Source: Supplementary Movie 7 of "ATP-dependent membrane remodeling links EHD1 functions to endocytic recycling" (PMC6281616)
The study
EHD1 is an ATP-binding protein of the dynamin family that works at the endocytic recycling compartment, a network of membrane tubules and vesicles in cells. The authors add purified human proteins to artificial lipid tubes in a flow cell and film the membrane by fluorescence microscopy. There are no cells in this assay.

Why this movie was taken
It belongs to the tests of the N-terminal region of EHD1. The file carries no descriptive caption; from the order of the movies and the text it should show the mutant EHD1(Δ2–9), which lacks residues 2–9, added with ATP (1 mM in these assays). Red is the membrane, labelled with the lipid dye p-Texas Red DHPE; the protein is not shown. The tubes (about 40% phosphatidylserine, the rest mostly phosphatidylcholine) lie on a coated coverslip at 37 °C. In this assay, brightness along a thin tube is used to estimate its radius. Single panel; the clock is in seconds and reads 399 s at the end; 400 frames, so probably about 1 s apart. The exact moment of protein addition is not stated. Scale bar 10 µm.

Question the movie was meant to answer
What, if anything, happens to the membrane tubes over time when this shortened EHD1 is added with ATP?

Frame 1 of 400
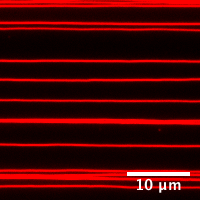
Lipid tubes, pulled out by flow and resting on a coated coverslip, stand in here for the tubular membranes of the recycling compartment. Each is a closed bilayer cylinder, its phosphatidylserine providing the negative charge that EHD proteins bind. EHD1 is known to dimerise through its ATP-binding domains, dock through its helical domains and assemble into scaffolds on curved membrane. In earlier work, full-length EHD1 with ATP remodelled such tubes into bulges separated by thinned stretches, some of which were cut. The N-terminal segment is thought to help control this, since in the relative EHD2 it can move from a pocket in the protein to the membrane. Removing residues 2–9 therefore asks whether assembly and ATP-driven remodelling still work without it.

The membrane now looks unremodelled: the separate tubes run unbroken across the field with nearly even dye signal, with no regular bulges, constrictions or gaps. The much thicker strands are probably wider tubes or several lying together; in places, strands visibly split. A small sideways step in one tube is more likely local pinning than protein action. Because the protein is unseen, bound EHD1 cannot be excluded, and the near-saturated display would hide modest differences in radius.

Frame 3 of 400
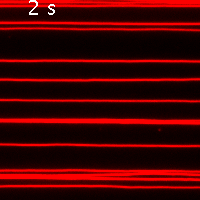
The tubes have not visibly responded over these first two seconds. Each separate tube keeps its course and its even dye signal, with no bulge, thinned stretch or cut, and even the small sideways step stays in place, which fits a tube held locally by the coverslip. Bare cylinders can persist like this because their ends and surface contacts hold them, so any later change in radius would need something to redistribute lipid along them.

The lower bundle, now free of the scale bar that covered part of it, shows a strand leaving the thick bundle and running up against its neighbour before separating again. This supports several tubes lying together there; the strand was uncovered, not newly formed.

Two seconds is too short to judge the mutant. EHD1(Δ2–9) may not have arrived yet, or may be binding without having assembled enough to deform the membrane.

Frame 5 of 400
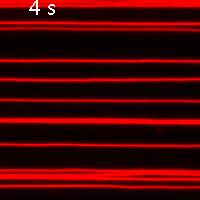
The tubes still show no response at 4 s. Each separate tube remains continuous on the same path, without a bulge, local thinning or cut, and the strands in the lower bundle join and part at the same places. The thin tubes look slightly softer and dimmer, but so do the surface specks and the bundles, which points to a small loss of focus and not to a fall in tube radius.

That distinction matters because real thinning would move lipid out of one stretch and into a neighbouring bulge or a connected reservoir, so scaffold-driven remodelling of the kind known for full-length EHD1 should make the signal uneven along a tube. No such redistribution is visible here. The mutant may not yet have arrived or may be bound without deforming the membrane, and this interval cannot separate those possibilities.

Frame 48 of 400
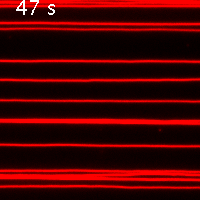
The tubes remain unremodelled through 47 s: each separate one is still continuous and evenly labelled, with no lasting bulge, thinned stretch or cut, and the bundle strands keep their junctions. The thin tubes have regained the sharpness they lacked at 4 s, after softening briefly again at about 18 s. Because this comes and goes on several tubes at once, it supports the earlier reading of focus change and not of radius.

The longer wait says a little more about the mutant. Lipid is fluid and can flow along a tube within seconds, so membrane supply is unlikely to be what holds remodelling back. If EHD1(Δ2–9) is already present, either it has bound too sparsely to form a deforming scaffold, or it has assembled without changing the radius enough to show. If it has not yet arrived, this is simply the bare-tube baseline. The unseen protein and unknown addition time leave these possibilities open.

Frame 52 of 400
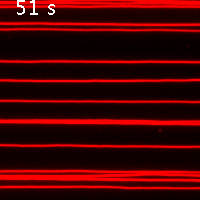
The tubes did not respond between 47 and 51 s: every separate tube is still continuous and evenly labelled, without a bulge, thinned stretch or cut. All of them blurred and dimmed together at 50 s, as did a speck on the coverslip, and all were sharp again a second later. A protein scaffold would have to bind and squeeze each tube at its own sites, and would be unlikely to reverse everywhere in one second, so this is focus and not constriction.

The thick middle strand now shows a faint dark seam toward one end, and the lower bundle's strands stand more clearly apart. The seam suggests that the middle strand is also at least two tubes lying side by side, resolved by better focus and not newly split. Whether EHD1(Δ2–9) has yet reached the membrane remains unknown; if it has, it has not produced visible remodelling.

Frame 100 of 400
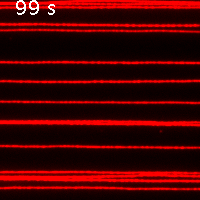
The tubes are now being remodelled: each has changed from a smooth cylinder into a fine chain of small bulges about 1 µm apart, separated by slightly thinner stretches. They were still smooth at 75 s, slightly rough at 83 s and clearly beaded by 91 s, and the beading persists at 99 s. Focus loss would blur whole tubes together, so it cannot explain brightness that alternates along each one.

Probably EHD1(Δ2–9) has reached the membrane and assembled at many sites. In earlier work EHD1 bulges the membrane where it oligomerises and leaves the stretches between severely thinned, the opposite of dynamin, which thins the membrane it covers (PMC13282721). The bulges are therefore the likelier sites of protein, with the thinner stretches giving up lipid to them. The close spacing and near-simultaneous onset on all tubes suggest many nucleation sites. A change in membrane tension could also bead tubes, and the unseen protein prevents a direct check.

The thick strands gain scalloped edges and clearer internal seams, supporting bundled tubes. No tube is cut. If the movie's assignment is right, residues 2–9 are not required to begin remodelling; whether this mutant can cut tubes remains open.

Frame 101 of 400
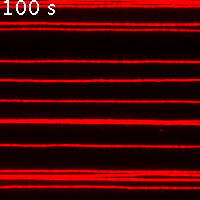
The tubes stay beaded over this one second without visibly advancing toward scission. Several bulges can be matched between the two frames at the same positions along their tube, including a neighbouring pair on the second single tube. The beads are therefore real membrane structures that outlast a frame, not detector noise. The slight shift of all tubes together, with the surface specks, is field drift and not tube movement.

This persistence tells us something, because a passing thermal ripple in a fluid bilayer should relax or move well within a second. Something is probably holding the radius pattern in place, most simply EHD1(Δ2–9) scaffolds beneath the bulges, although beading driven by tension could also last this long. The gaps between bulges look slightly crisper, but the change is within frame-to-frame focus variation and does not show further constriction. Every tube remains continuous, so the mutant's ability to cut is still untested.

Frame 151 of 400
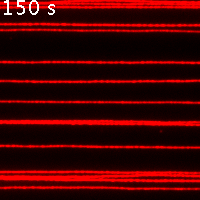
The tubes stay beaded for another 50 s without going on to scission: every separate tube is still continuous at 150 s, and the thinner stretches between bulges are at most slightly more distinct. The fast phase was therefore the onset before 91–99 s, and the membrane has since stayed close to a plateau.

The pattern is stable over seconds and drifts over tens of seconds. Most bulges can be followed across 8 s, and about half of the pattern is still recognisable after 20–30 s on most tubes; one bulge beside a slight bend in the second single tube keeps its place throughout. Bulges wander a little, fade or are replaced, so lipid still passes between them. Persistence this long argues against passing thermal ripples and fits EHD1(Δ2–9) assemblies that hold their bulges for a while and then reorganise. Beading sustained by altered membrane tension could look similar. Either way, nothing yet resembles a few large bulges with long thinned stretches between them.

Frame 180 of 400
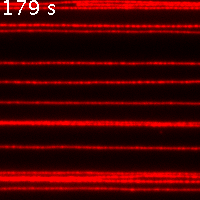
One strand in the uppermost bundle breaks during this interval, about 90 s after beading began. It is whole until about 167 s; at 168 s a dark gap opens in it between two neighbours that stay continuous. One blunt end runs back about 3 µm by 179 s, fastest at about 174–176 s, and on the other side the strand also shortens away from the same spot. Two ends leaving one point means the tube was severed, and tension and bending energy then pulled its membrane back. The clock label covers the break itself, so no neck can be seen giving way. EHD1(Δ2–9) may have cut it at a thinned stretch, or local stress in the bundle may have torn it.

The separate tubes stay continuous and finely beaded. At 179 s rows of bulges stand out along nearly all of them while everything dims and blurs together, so the dimming is focus loss; lower brightness brings the bulges out of display saturation. Clipping could therefore also have hidden gradual deepening. The dim stretches still carry signal, so on these tubes they are narrower necks and not cuts.

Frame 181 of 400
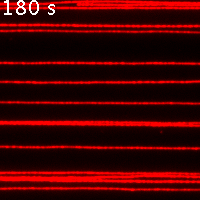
The separate tubes did not change their shape over this second: they remain continuous and beaded, with no new cut. All of them brighten together as the surface speck and the bundle seams sharpen, so the return of focus accounts for the stronger signal, not lipid flowing in or the tubes widening. The free end of the severed strand in the uppermost bundle moves back only about 0.1 µm.

The same bulges can be followed through this change. On the single tube below the thick middle strand, a row of neighbouring bulges keeps its positions and spacing, as do several on the tube above that strand. They look less distinct along many stretches now mainly because the brighter signal clips, which supports the earlier reading that saturation hides part of the radius variation; the necks have not necessarily relaxed.

Bulges that hold for tens of seconds before they rearrange would fit EHD1(Δ2–9) assemblies that slowly reorganise, or beading sustained by altered membrane tension. This interval does not separate the two.

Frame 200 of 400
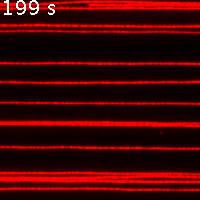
The severed strand in the uppermost bundle keeps losing length as its membrane is drawn back. Its blunt end lies between two continuous neighbours and moves about 1.9 µm along the bundle, most of it in the first 10 s and then more slowly, while the dark gap behind it lengthens. On the far side of the gap the other part of the strand withdraws in the opposite direction, leaving its neighbour alone there. Focus loss would not move edges apart, so both ends of a cut tube are retracting as tension and bending energy pull their lipid back. The slow pace, over many seconds, would fit drag from the surface or neighbouring tubes.

This confirms that the membrane in this strand was interrupted after beading began. It does not show the cause: EHD1(Δ2–9) may have severed the tube, or it may have torn under stress in the bundle.

The separate tubes stay continuous, with fine beads that wander slowly without deepening into cuts, so scission of a single tube by the mutant is still not seen.

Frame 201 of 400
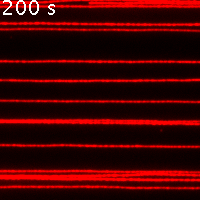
The tubes hold their beaded shape over this second, and no new cut appears. Everything shifts sideways together, including the specks on the coverslip, so the field has drifted and the tubes have not been pulled. Once that shift is allowed for, many bulges keep their place and spacing, most clearly on the single tube below the thick middle strand. Other bulges are harder to match, particularly where the signal clips. This again fits a radius pattern that is steady from second to second and reorganises only over tens of seconds, as EHD1(Δ2–9) assemblies holding their bulges could produce, or tension-driven beading.

The free end in the uppermost bundle has barely moved, no more than frame-to-frame uncertainty. That agrees with the slowing withdrawal already seen: either drag from its neighbours or the surface now nearly balances the pull on its membrane, or a contact is holding it.

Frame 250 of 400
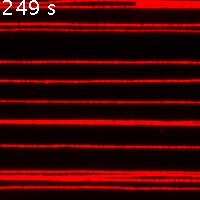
The severed strand in the uppermost bundle makes its largest run so far. Its free end creeps until about 216 s, then retracts about 7 µm by 249 s in uneven steps, one of them about 1 µm in a single second. Near standstill followed by sudden steps points to contacts with the neighbouring tubes or surface that hold the end and then release it, more than to smooth drag alone. The opposite part of the strand also withdraws further.

On the second single tube, one bulge becomes distinct between about 230 and 241 s and is larger at 249 s in the same place; a smaller one further along has held its position since about 224 s. The first single tube also carries a bulge larger than its fine beads. Growth at a fixed site would fit an EHD1(Δ2–9) assembly drawing lipid into the membrane it covers from the stretches beside it, although a local tension change or surface pin could also collect membrane there. This is local: beading along the tubes as a whole has not become coarser, and every separate tube stays continuous, so the necks beside these bulges have not been cut.

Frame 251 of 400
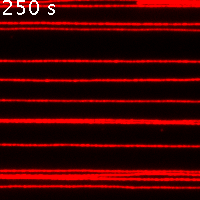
The tubes keep the same radius pattern over this second, with no new cut and no measurable growth of the larger bulges. Every tube shifts sideways together with the coverslip speck, so this is field drift. Once that is allowed for, the large bulge on the second single tube and its smaller neighbour stay in place, as does the larger bulge on the first single tube. That last one looks slightly crisper now, but no more than focus flicker would explain.

Gathering at isolated sites on two tubes would fit EHD1(Δ2–9) assemblies holding lipid in the bulges they cover, though surface pinning could also hold bulges in place. Lipid transfer is probably too gradual to register in one second. The free end in the uppermost bundle has moved no more than about 0.1 µm, which fits its stepwise retraction.

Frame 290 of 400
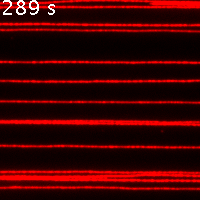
A stretch of the first single tube about 3 µm long has become thinner. Clearest from about 276 s, it lies between two bulges and its dye signal is about 15% below the rest of that tube, though still continuous. Display clipping of the brighter parts makes that an underestimate. Modest dimming and sharper focus affect every tube, so they cannot explain one stretch. Bulges flanking a thinned stretch is what EHD1 produces in earlier work, where the membrane between its assemblies thins (PMC13282721); a local tension change remains an alternative.

Elsewhere the tubes remain finely beaded, with no new cut. The larger bulges seen at 250 s on the first and second single tubes have faded, so lipid still exchanges between bulges over tens of seconds. The general softening at 263 s was focus loss.

The free end in the uppermost bundle retracted a further 2 µm, mostly before 270 s, then crept and now looks more tapered. This second run and slowdown supports withdrawal limited by contacts with its neighbours or the surface.

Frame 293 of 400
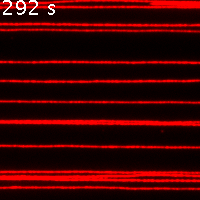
The tubes stay beaded and continuous over these three seconds, with no new cut and no net remodelling. All of them dimmed and blurred together at 290 s, as did the bundle seams, and had recovered by 292 s, so this was focus loss and not thinning. As at 179 s, rows of closely spaced bulges showed through the dimming on nearly every separate tube, which confirms that the beading is still widespread even where the brighter signal now clips it.

Small changes appear locally. On the single tube just above the thick middle strand, a bulge that was not distinct at 289 s is visible at 291 s and holds its place at 292 s, while the bulge on the first single tube stands out less, perhaps only through clipping. Some lipid is probably still passing between neighbouring bulges, although most of the pattern holds over these seconds, as EHD1(Δ2–9) assemblies that keep their bulges in place or tension-driven beading would allow. The free end in the uppermost bundle has not measurably moved, consistent with a pause between retraction steps.

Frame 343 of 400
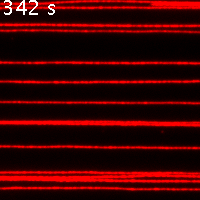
The membrane stays beaded and does not move on to scission of a separate tube: every one is still continuous at 342 s. On the second single tube several prominent bulges seen at 317 s are still at the same sites at 325 s and at 342 s. The tube just above the thick middle strand shows more change: a bulge clear at 300 s has weakened and one now stands out a little further along, either the same bulge displaced or a new one. Lipid therefore still moves between bulges, but slowly, and much of the pattern is held in place for tens of seconds. That would fit EHD1(Δ2–9) assemblies that stay put on their bulges and only gradually reorganise; beading held by altered tension is not excluded. The thinned stretch of the first single tube is still dimmer than the rest of that tube.

The necks look crisper at 342 s, but slightly lower brightness also reduces clipping, so deepening is uncertain.

The free end in the uppermost bundle has not retracted measurably for about 50 s, much longer than its earlier stall. It is probably held by a firmer contact with its neighbours or the surface, or the pull on it has dropped.

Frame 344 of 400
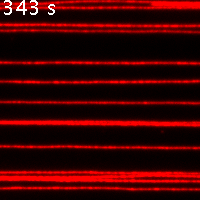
The tubes keep the same beaded shape over this second, with no new cut and no net remodelling. Their signal dims slightly and the bundle seams soften together, so a small focus change, not narrowing, best explains why the bulges and necks now stand out more: less of the signal clips. The necks of the first single tube look darker in places but still carry signal, so its membrane remains continuous.

Individual bulges survive the change. The second single tube keeps a distinct bulge near its slight bend, the tube just above the thick middle strand keeps its most prominent one, and several bulges on the tube below that strand can be matched. This again fits a radius pattern that is held from second to second, as EHD1(Δ2–9) assemblies on the bulges or tension-driven beading could both produce. The free end in the uppermost bundle has not visibly moved, so its long pause continues.

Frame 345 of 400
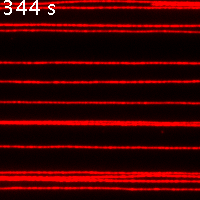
The tubes keep their beaded shape over this second, with no new cut and no net remodelling. Their signal brightens as the coverslip specks and bundle seams sharpen together, so focus has returned and the dimming at 343 s was not narrowing. Bulges can be matched through this change: the tube just above the thick middle strand keeps its two clearest ones, and the tube below that strand keeps at least four, with the same spacing. The pattern is therefore a property of the membrane, as EHD1(Δ2–9) assemblies on the bulges or tension-driven beading could both produce.

The seam inside the thick middle strand now resolves as a broken row of dark gaps, probably where necks of neighbouring tubes leave space between bulges that touch. This suggests that bundled tubes are beaded too. The free end in the uppermost bundle has not visibly moved.

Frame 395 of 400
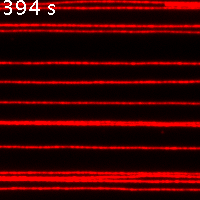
The free tube end in the uppermost bundle is retracting again, so membrane is still being drawn back along this severed strand. It barely moved until about 361 s, advanced clearly to 377 s, slowed, then moved again by 394 s in the same direction, lengthening the dark gap behind it by about 2 µm in all. This shows that the long pause was not a permanent loss of pull. A contact with the neighbouring tubes or surface probably gave way, and tension and bending energy resumed the withdrawal.

The single tubes stay beaded and continuous, without a new cut. The bulge near the bend of the second single tube faded within about 17 s, while one on the first single tube stands out more clearly at 394 s. Lipid is probably still redistributing slowly, as EHD1(Δ2–9) assemblies that reorganise over tens of seconds or tension-driven beading would allow. The thinned stretch on the first single tube persists but has not been cut.

About five minutes of beading without visible scission of these tubes suggests that the initial deformation is not, by itself, enough to cut them here. No full-length protein is shown in this movie, and tube size also affects cutting, so this cannot be assigned to the deletion.

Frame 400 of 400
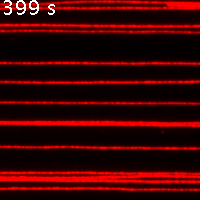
The membrane ends the recording still beaded, with every single tube continuous at 399 s and no new cut. The bulge on the first single tube keeps its place for several seconds, then stands out less in the last frame, no more than flicker or a small exchange of lipid with its neighbours would explain. The free end in the uppermost bundle makes a short further step, mostly in the first second or two, then nearly holds while the coverslip speck stays put. This again fits retraction against contacts that release intermittently.

Overall, smooth tubes became beaded between about 75 and 91 s, then stayed beaded for five minutes with slow turnover of individual bulges. One strand in the uppermost bundle broke at about 168 s, and the first single tube kept a thinned stretch about 3 µm long from about 276 s, but no single tube was cut. If EHD1(Δ2–9) caused the beading, it probably binds and bulges membrane without residues 2–9. Other work reports that deleting the N-terminal residues of EHD1 makes its membrane scaffold less stable (PMC13427840), so inefficient cutting would be a reasonable guess. The protein is unseen, tension-driven beading is not excluded, and the cause of the one break is unknown.

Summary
EHD1 uses ATP and assembles on negatively charged membrane tubes. In earlier work the full-length protein bulges the membrane where it oligomerises and thins the stretches between until some break (PMC13282721). Here the tubes stayed smooth and continuous until about 75 s, roughened by 83 s and were beaded by 91 s, on all separate tubes at nearly the same time, with bulges about 1 µm apart. The beading then lasted to 399 s. Many bulges held their place for tens of seconds, some for over 100 s, while others faded or appeared, so lipid probably passed slowly between them. From about 276 s the first single tube kept a thinned stretch about 3 µm long. No separate tube was cut. In the uppermost bundle, one strand broke at about 168 s; its two ends withdrew in opposite directions, and the one that could be followed retracted in steps, about 18 µm in all, probably pulled by tension and bending energy against contacts with its neighbours or the surface. Brief shared dimming was focus loss, not thinning.

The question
The movie answers the question partly. The membrane did change: smooth tubes (frame 1) became finely beaded (frame 100) and remained so (frames 200, 293 and 400). One bundled strand was severed (between frames 167 and 169), but none of the separate tubes in about five minutes of beading. In the study's Supplementary Movie 1, described by its reviewers as scission by EHD1 with ATP, tubes beaded from about 50 s, a single tube was cut by 74 s and several more by 108 s. If the assignment is right, EHD1(Δ2–9) probably still bulges membrane but cuts it less readily, which would fit a reported loss of scaffold stability when the N-terminal residues are deleted (PMC13427840). The comparison is one movie each, and tube size also affects cutting. The protein is unseen, its addition time is unknown, no protein-free control was found, display saturation hides radius changes, and tension-driven beading remains possible.

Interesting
1. The broken strand appeared about 90 s after beading began. It could be scission by the mutant at a thinned stretch or a tear under stress in the bundle. That it broke, and when, is clear; the cause is not. Its free end then withdrew about 5 µm by 199 s, about 10 µm more by 292 s, but under 3 µm by 399 s, with pauses and restarts. Contacts probably hold and release it. Counting breaks with and without protein, and varying surface coating and tube spacing with labelled protein, would separate these.

2. About half of the bead pattern was still recognisable after roughly 20 s, with no general coarsening. Patterns drifted at similar rates on most beaded tubes in Supplementary Movie 1, so slow turnover need not be peculiar to the mutant. It could reflect assemblies that reorganise or tension-driven beading. Two-colour imaging of unsaturated tubes, with ATP, a non-hydrolysable analogue or buffer alone, would test whether protein sits on the bulges.

3. Beading began on all separate tubes within about 16 s. Protein arrival, delayed assembly or a shared tension change could synchronise it. The timing is well supported; the trigger is a guess. A soluble tracer marking arrival, a protein concentration series and a buffer-only injection would distinguish these.

